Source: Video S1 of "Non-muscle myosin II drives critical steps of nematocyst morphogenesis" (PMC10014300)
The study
Nematocysts are the stinging organelles of cnidarians, each a capsule with a long tube, made inside a nematocyte. Nematocytes develop in nests of connected, synchronised cells in the body column. The authors study a myosin and the lectin NOWA, earlier described as a capsule wall protein, using inhibitors, knockdown and transgenic polyps.

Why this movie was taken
To follow NOWA in living, developing nematocysts. The animals are transgenic Hydra vulgaris (AEP) expressing a NOWA-GFP fusion under the NOWA promoter; no inhibitor of nematocyst formation was used. Tentacles and foot were removed, and the body column was embedded in agarose and relaxed with linalool. Left: GFP fluorescence (widefield, projection of 3 slices, denoised). Right: the corresponding bright field, with a clock in hours; a white circle marks one cell of the nest. The white arrow in the first frame marks an external tube; other arrows were added by the authors. One stack every 8 min for about 10 h. Scale bar 20 µm.

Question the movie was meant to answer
Where is NOWA-GFP in developing nematocysts, and do its distribution and the shape of the capsule and tube change over time?

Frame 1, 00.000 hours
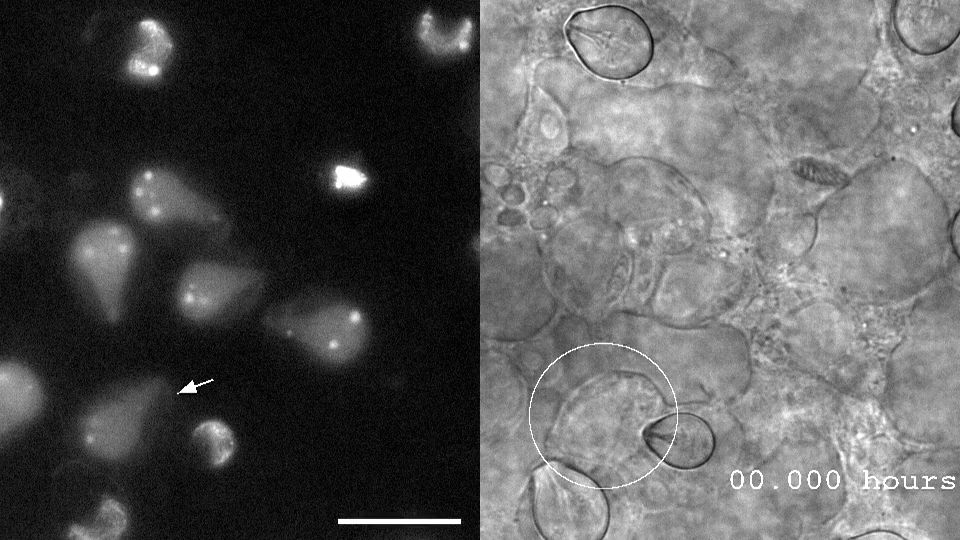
The movie follows a nest of sister nematocytes in the Hydra body column, each building one nematocyst inside a giant post-Golgi vesicle. From other work, the capsule base forms first, the tube then grows out as an extension of one end, and after completion it invaginates while minicollagens and related proteins cross-link and compact the wall [PMC4863159]. Poly-γ-glutamate made at final maturation builds the roughly 150 bar that powers discharge [PMC4321713]. NOWA was assigned to the wall, so the fusion protein tests whether it sits there throughout or moves as the tube forms.

The nest is now at the external-tube stage: five capsules share a pear shape, each tapering into a narrow neck, and the arrowed one marks where the tube emerges. Their similar form fits synchronised development. NOWA-GFP fills each capsule diffusely, with no distinct wall rim, and concentrates in a few puncta mostly toward the broad end. These may be aggregates in the matrix or NOWA-rich vesicles outside it; widefield cannot separate them. A rounder labelled capsule is cut by the edge of the view and shows no neck.

Mature neighbours provide the comparison. Their capsules are sharply refractile, some with visible stylets or coiled tubes, and several carry bright, crescent-like NOWA-GFP. The nest's capsules are barely visible in bright field, so their contents and walls are probably not yet condensed.

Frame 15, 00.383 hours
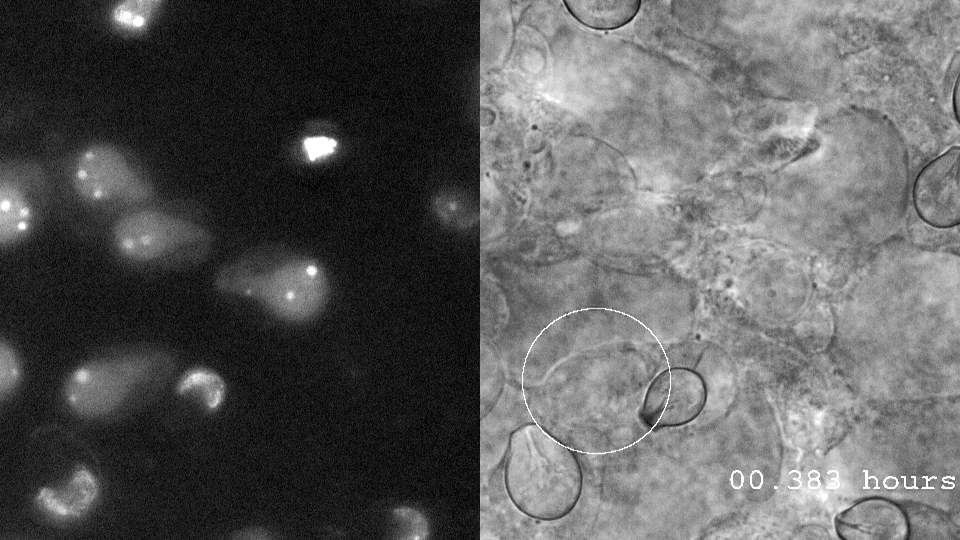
The nest stays at the external-tube stage: over these 23 minutes no capsule visibly draws its neck in, and NOWA-GFP still fills each lumen without a wall rim. The clearest changes are in position. The tissue shifts as a whole, and one sister capsule turns so that its taper is lost from view and its puncta face another way. That is probably tilting in living, incompletely relaxed tissue, not rounding up.

In the sister nearest the mature, very bright nematocyst, two puncta in the bulb and one near the neck keep nearly the same arrangement. They are therefore probably anchored, either in a gel-like matrix or at the capsule surface, since free particles should have wandered. Puncta in the other sisters vary more, but changing focus could explain that. Dim NOWA-GFP around several necks may be out-of-focus external tube or fusion protein still in the cytoplasm. The mature neighbours keep their crescents.

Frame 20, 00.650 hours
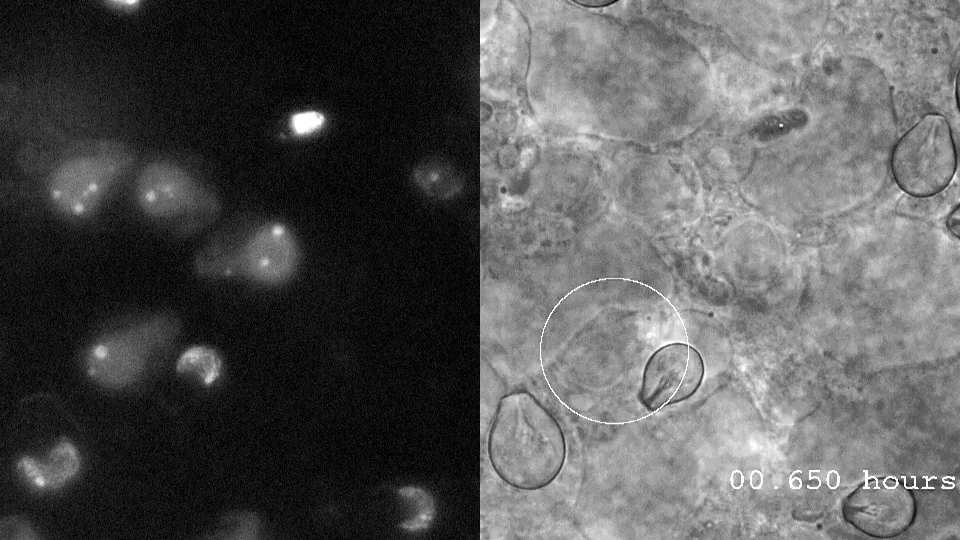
The nest remains at the external-tube stage, and its main activity over these 16 minutes is capsules turning rather than changing form. In the sister farthest from the very bright nematocyst, the neck swings through a large angle while the main puncta swing the same way and stay toward the broad end. Capsule and puncta thus turn roughly as one body, which extends the case for anchored puncta to a second sister, without showing whether they sit in the matrix or at the capsule surface. The middle sister's neck turns slightly the opposite way, so tissue drift alone cannot explain this. Cells probably shift or tilt separately in the relaxed column, or the organelle turns within its cell.

The circled capsule looks a little more compact, but its faint neck extension persists, so tilt is as likely as early tube retraction. NOWA-GFP still fills the lumens diffusely. A mature neighbour's crescent looks fuller as its tube or stylet structures come into view, probably from reorientation or focus rather than redistribution.

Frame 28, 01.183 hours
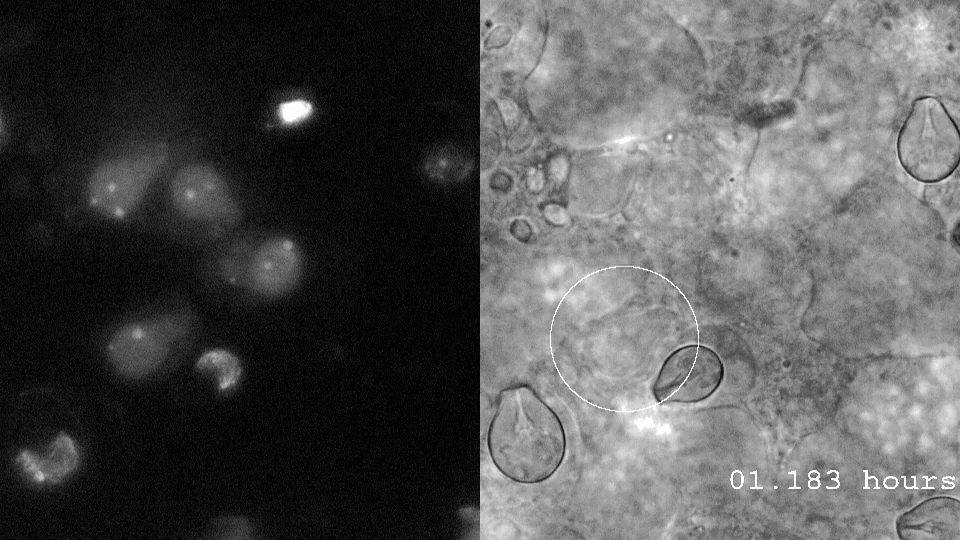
The nest stays at the external-tube stage: over 32 minutes the sister capsules keep a broad bulb and a faint neck, and NOWA-GFP still fills the lumens without a wall rim. The sister nearest the very bright nematocyst looks rounder because its neck signal fades, but its puncta also dim while keeping roughly the same arrangement, so focus explains this better than invagination.

The circled capsule qualifies the rigid-body reading. Its main punctum moves steadily from the broad end toward the middle of the bulb while the neck keeps its direction and most of its length. Either the capsule tilts slightly, or this punctum can slide along the surface or through a still-fluid matrix, so anchoring may not hold in every sister.

The two sisters farthest from the circled cell shift farther than their neighbours as the outlines of the surrounding vacuolated epithelial cells change. The relaxed epithelium is therefore probably deforming around the nest, with no clear sign that the nematocytes are migrating.

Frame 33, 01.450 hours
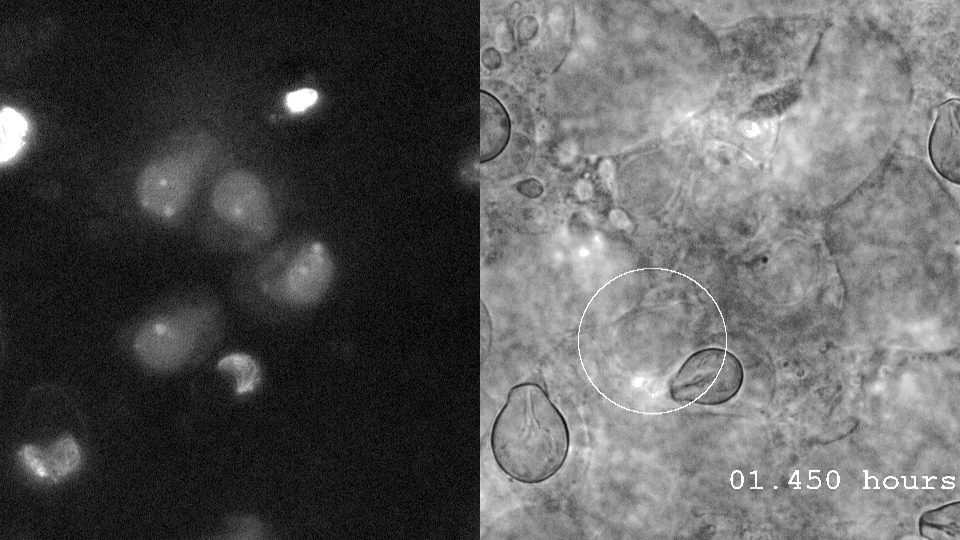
The nest stays at the external-tube stage over these 16 minutes: all four clearly visible sisters keep a bulb and at least a faint neck, and NOWA-GFP still fills the lumens without forming a rim. What moves is the tissue. The sister farthest from the circled cell travels about twice as far as that cell, while the large mature nematocyst beyond the circled cell barely moves. Such graded displacement suggests that the relaxed epithelium is shearing around the nest. It also carries another strongly NOWA-GFP-positive mature nematocyst into view.

In the most displaced sister, three puncta keep their triangle, supporting anchoring there. In the next sister, the main punctum shifts toward the neck side of the bulb while the neck swings the opposite way; flat rotation cannot produce this, so the capsule tilts or the punctum moves within it. The circled cell's main punctum now holds its place, so its earlier drift was not a continuing slide and was perhaps tilt.

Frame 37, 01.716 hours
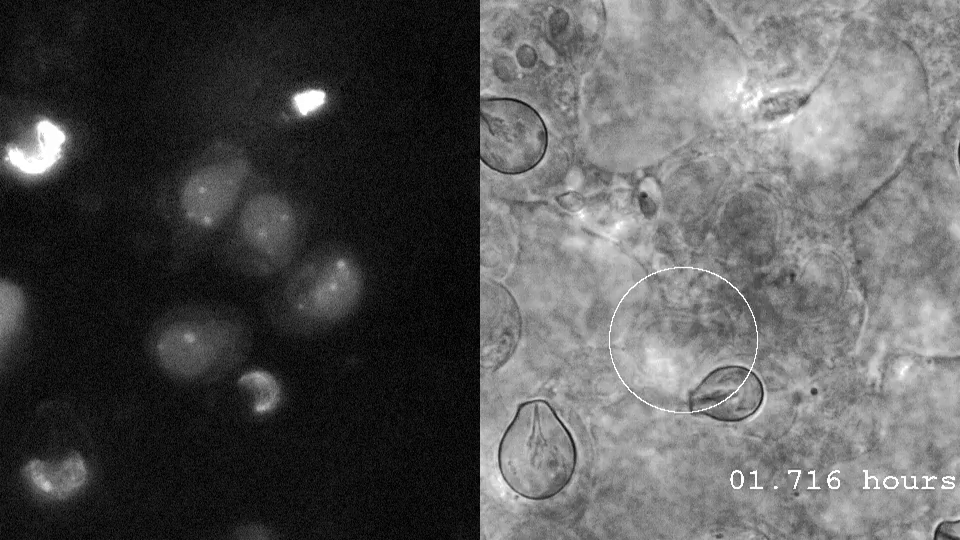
The nest is still near the external-tube stage. Tissue shear across it is weaker but has not stopped: the sister farthest from the circled cell moves about 7 µm in 16 minutes, the circled cell about 4 µm. That farthest sister keeps its neck and puncta triangle. The circled capsule also keeps its two puncta, but its neck now blends into a dim, broad NOWA-GFP zone around the bulb. That is more likely external tube or cytoplasmic fusion protein seen at another tilt or focus than retraction, since the bulb neither grows nor brightens clearly.

The mature neighbours are more informative. In three capsules, including the strongly labelled one now fully in view, the NOWA-GFP crescent lies at the base and opens toward the stylet-bearing apex. Such polarity does not fit a uniform wall coat; NOWA is probably in the coiled inner tube, or in matrix displaced by the stylets. A further capsule at the edge, probably the round one glimpsed there at the start, is diffusely filled and weakly refractile, possibly a less mature stage.

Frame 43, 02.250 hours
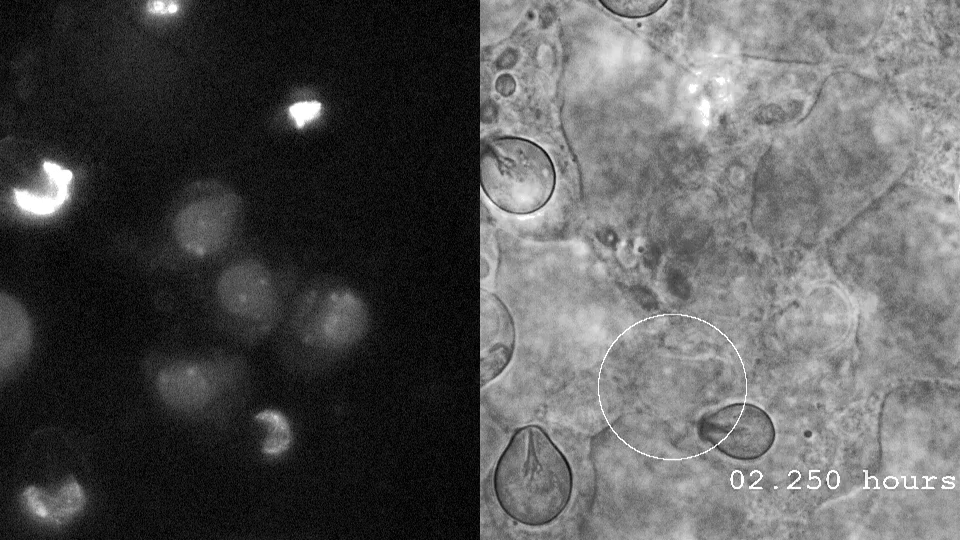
One sister now shows the first change inside its capsule. In the cell nearest the very bright nematocyst, the bulb was evenly filled apart from two puncta. From about 1.9 hours its large basal punctum weakens, and by 2.25 hours several smaller spots and a short bright band lie toward the neck side. NOWA-GFP may be gathering along the first part of an entering tube, or an aggregate may be breaking up in the matrix. Tilt could contribute, but spots have been added rather than merely moved. The other lumens stay diffuse, without a wall rim, and most necks are no longer distinct.

A second, dimmer NOWA-GFP compartment beside each bulb is easier to read. In the sister farthest from the circled cell it becomes a rounded cap with a fairly definite outer edge, and the others show similar one-sided haloes. Blur from the lumen alone should not be so lopsided. In Hydra stained for minicollagen-1, residual protein in the secretory pathway forms a halo close to the capsule during tube invagination [PMC4863159], so fusion protein in that pathway is a likely source here. External tube could add to it, but none is resolved.

The nest slides 5 to 8 µm in the last 16 minutes, past mature nematocysts that move less than 3 µm.

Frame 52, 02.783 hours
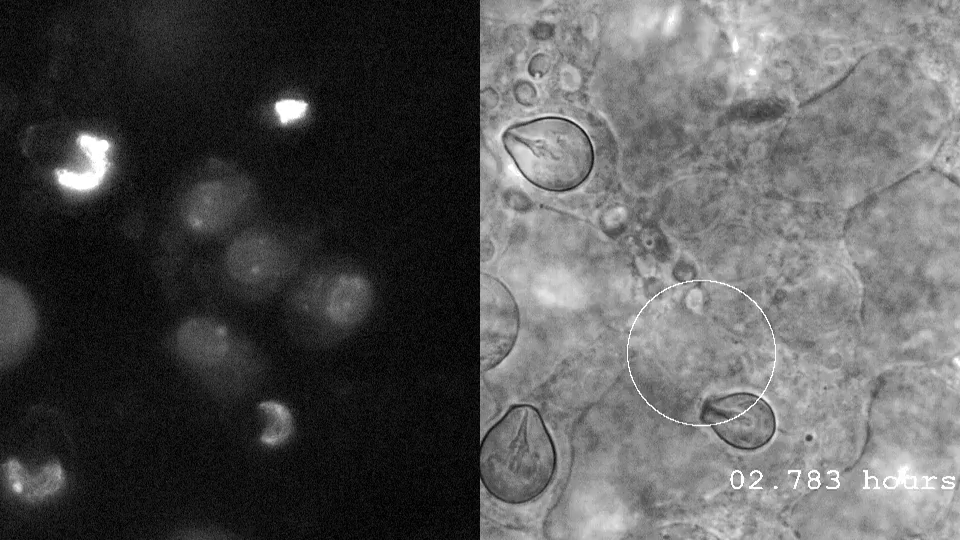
The sister nearest the very bright nematocyst has now organised its NOWA-GFP into a small elongated loop inside the bulb. The loop lies toward the neck side, and diffuse lumen continues beyond it, so it does not follow the whole capsule margin. That position fits a tube beginning to enter from the apex, though NOWA-rich matrix on one side or a tilted layer could look similar. The other three lumens remain mostly diffuse, so this cell is ahead of its sisters.

The dim NOWA-GFP compartment looks physically tied to each capsule. In the circled cell it swings partway around the bulb, mostly within the first 16 minutes, and the main punctum turns the same way. Bulb, punctum and dim zone therefore probably rotate together, as expected if the dim zone is the cell's own cytoplasm. The farthest sister keeps its cap and basal punctum, and the nest drifts well past the almost stationary small mature nematocyst beside the circled cell.

The strongly labelled mature capsule shows a faint signal along its apical outline, opposite the crescent; the large mature capsule near the circled cell has carried a similar arc since the start. A minor wall pool may thus coexist with the crescent, though light scattered by the refractile wall could mimic it.

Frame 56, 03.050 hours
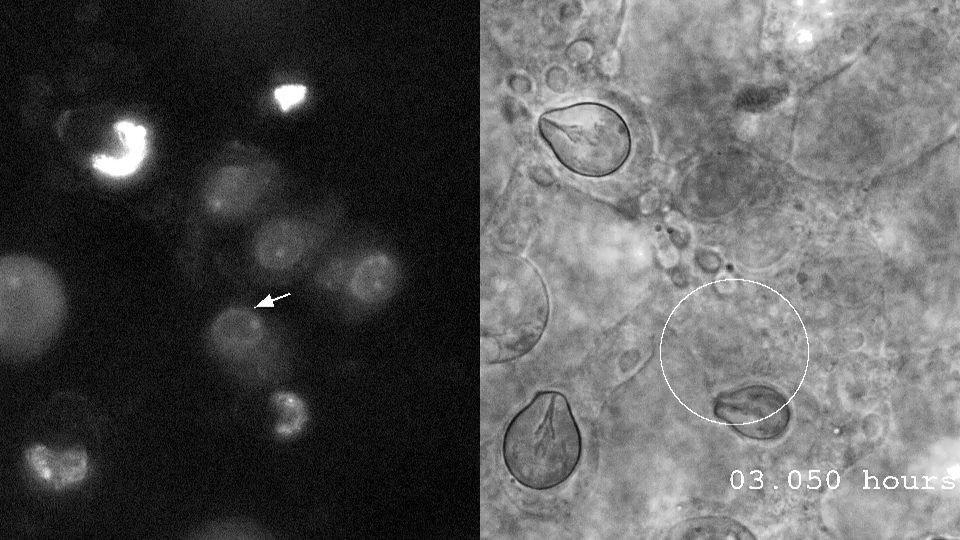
The circled capsule gives its first sign of internal NOWA organisation. In its bulb, which was evenly filled, a faint line now follows the margin around a darker centre, beginning within the first 8 minutes and clearer by the second time point, where the authors' arrow draws attention to it. Over these 16 minutes the centre falls from about nine-tenths to eight-tenths of the margin's brightness. The main punctum lies on or beside this line. NOWA-GFP may be gathering at the inner wall, or the first part of the tube may be entering and lying beneath it. A change of focus could also reveal an existing layer. The dim zone beside the bulb persists and says little either way, since it may be cytoplasmic fusion protein.

The sister on the nest's outer flank, which formed a loop earlier, keeps it more distinctly. The other two remain mostly diffuse, one with a trace of a margin, so the nest may not be perfectly synchronous, or the capsules differ in tilt.

In the strongly labelled mature capsule, the faint apical arc travels with it, supporting a small apical pool separate from the basal crescent, though scatter remains possible.

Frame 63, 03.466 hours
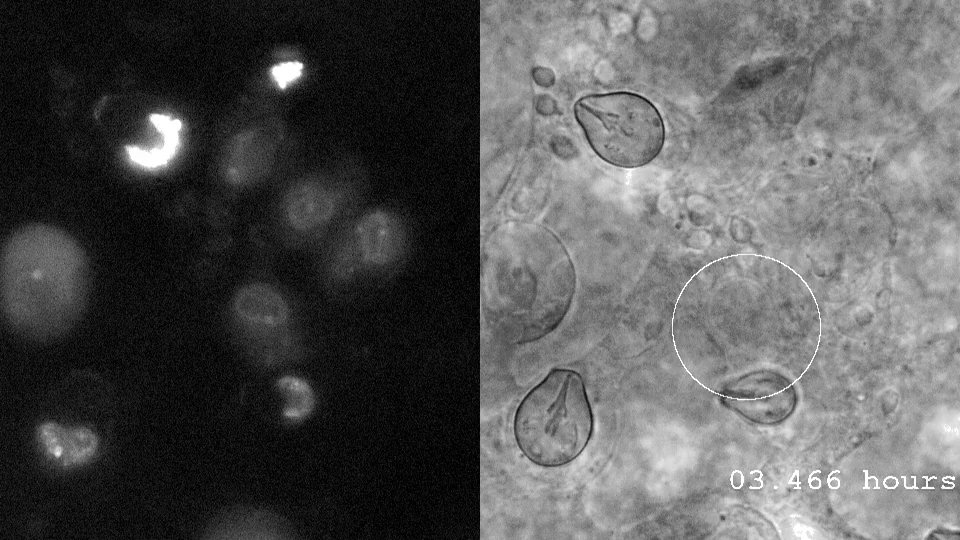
The marginal NOWA-GFP line now looks like a real feature of the capsules, because it persists through these 25 minutes and spreads within the nest. In the circled capsule it becomes a nearly closed oval around a dimmer lumen. The flank sister keeps its ring, which now looks elongated with a brighter side, and the middle sister gains a faint one. The farthest remains the most diffuse. A passing focus change is therefore less likely, and the sisters seem to share a transition slightly out of step. NOWA may be gathering at the wall, or early invaginated tube may be lying against it; no tube is resolved.

The circled capsule's main punctum travels along the oval toward the dim zone, turning farther than that zone does. It probably lies at or near the capsule surface, moving by tilt or sliding. The dim zone persists and the bulb does not clearly enlarge. Because that zone may be cytoplasm rather than tube, neither observation shows how much tube is still outside.

The large, weakly refractile capsule entering the view is still diffusely filled, with one punctum and some internal structure in bright field, consistent with an unfinished nematocyst.

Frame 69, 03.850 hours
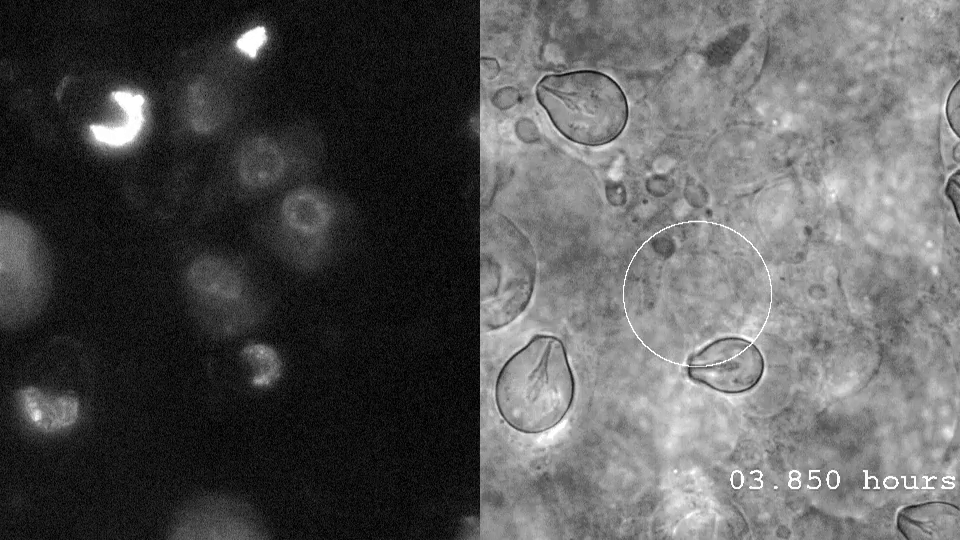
NOWA-GFP is now organised into an internal shell or ring across the nest, though still unevenly. The flank sister leads: over these 23 minutes its elongated ring becomes a rounder one around a clear dark centre, about two-thirds as bright as the margin. The middle sister's ring strengthens, its centre at about four-fifths, with a punctum inside it or on its near surface, and the farthest sister, until now the most diffuse, gains a brighter line along one side. This supports a shared transition running slightly out of step. The change in ring shape could reflect tilting of a NOWA layer beneath the wall, or rearrangement of a tube coiling inside.

The circled capsule's oval softens while its main punctum persists, so a slight tilt is likelier than loss of the layer. Its dim neighbouring zone remains nearly as large as the bulb and contains a faint punctum, and the flank sister keeps a broad halo. These show that NOWA-GFP outside the capsule persists, as secretory cargo, external tube or both.

The large immature capsule stays evenly filled, so ring formation is not simply a whole-field focus effect.

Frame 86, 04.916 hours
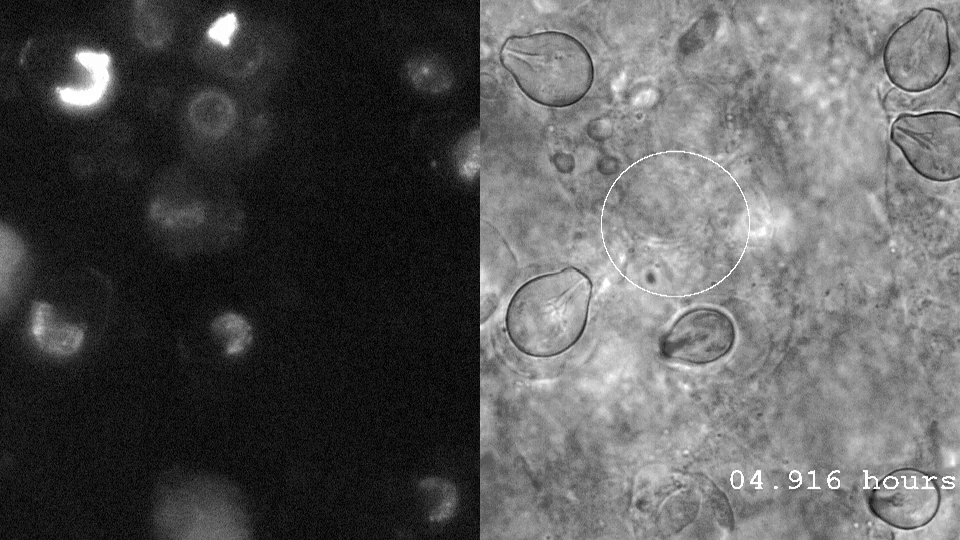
The nest now separates into two NOWA-GFP patterns that may reflect the capsule's three-dimensional shape. The circled capsule, oval at the start, becomes a narrow, slightly constricted band by 4.250 hours and keeps that form, while the flank sister keeps a round or slightly elongated ring whose dark centre grows clearer. A spherical shell would look round from every side, so NOWA-GFP may form a flattened shell, cup or ring, seen nearly edge-on in the circled cell and face-on in its sister. Alternatively, the circled capsule is truly narrowing or folding while its tube invaginates; one viewing direction cannot decide. This qualifies my reading of its softened oval as slight tilt.

The circled cell's dim zone remains broad, and small faint spots appear in the material beside both this band and the flank ring. They may be vesicles or loops of external tube, so complete internalisation cannot be assumed.

As the large mature nematocyst turns, its basal crescent turns with it, confirming polarity fixed to the capsule.

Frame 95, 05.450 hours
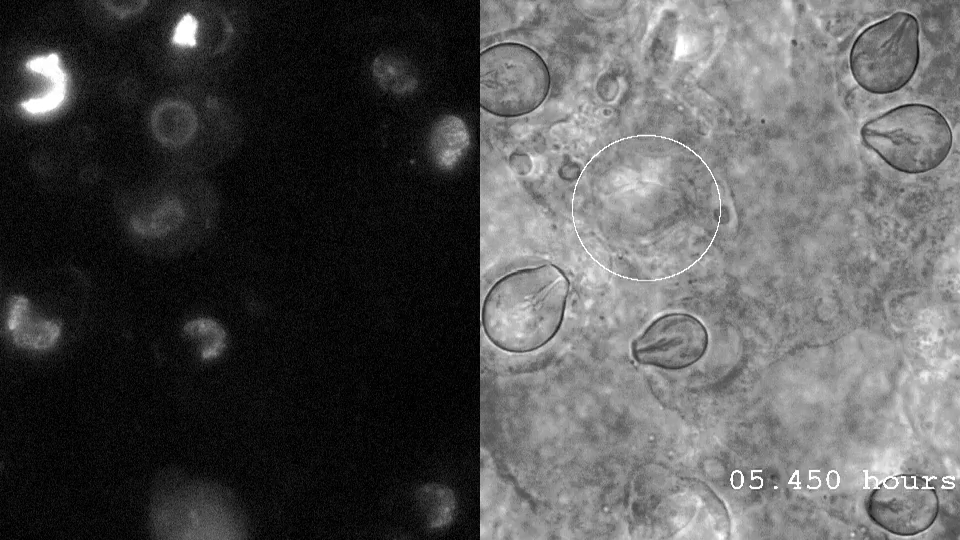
The circled capsule is turning, and the turn exposes more of its NOWA-GFP layer. The nearly straight, constricted band holds until about 5.05 hours. It then tilts, mostly after 5.2 hours, and becomes a bent body with one larger lobe, whose bright margin surrounds a dimmer centre, and a narrower end. A simple flattened ring seen edge-on explains this bent form poorly. In bright field a smooth, rounded outline appears just outside the layer at about 5.2 to 5.3 hours and shows no matching constriction. If it is the capsule wall, the contents rather than the capsule are bent, perhaps around an internal tube.

The adjacent sister keeps a round ring of nearly constant size, and ring-like margins remain visible in sisters nearer the nest's far end. This consistency weakens my flat-ring reading and favours a rounded layer in these cells, though their orientations may happen to match.

Dim NOWA-GFP now surrounds the circled capsule more evenly, with a rounded outer limit. It probably marks cytoplasm containing secretory vesicles or external tube, so the movie does not yet show complete invagination. The mature capsules keep their basal crescents.

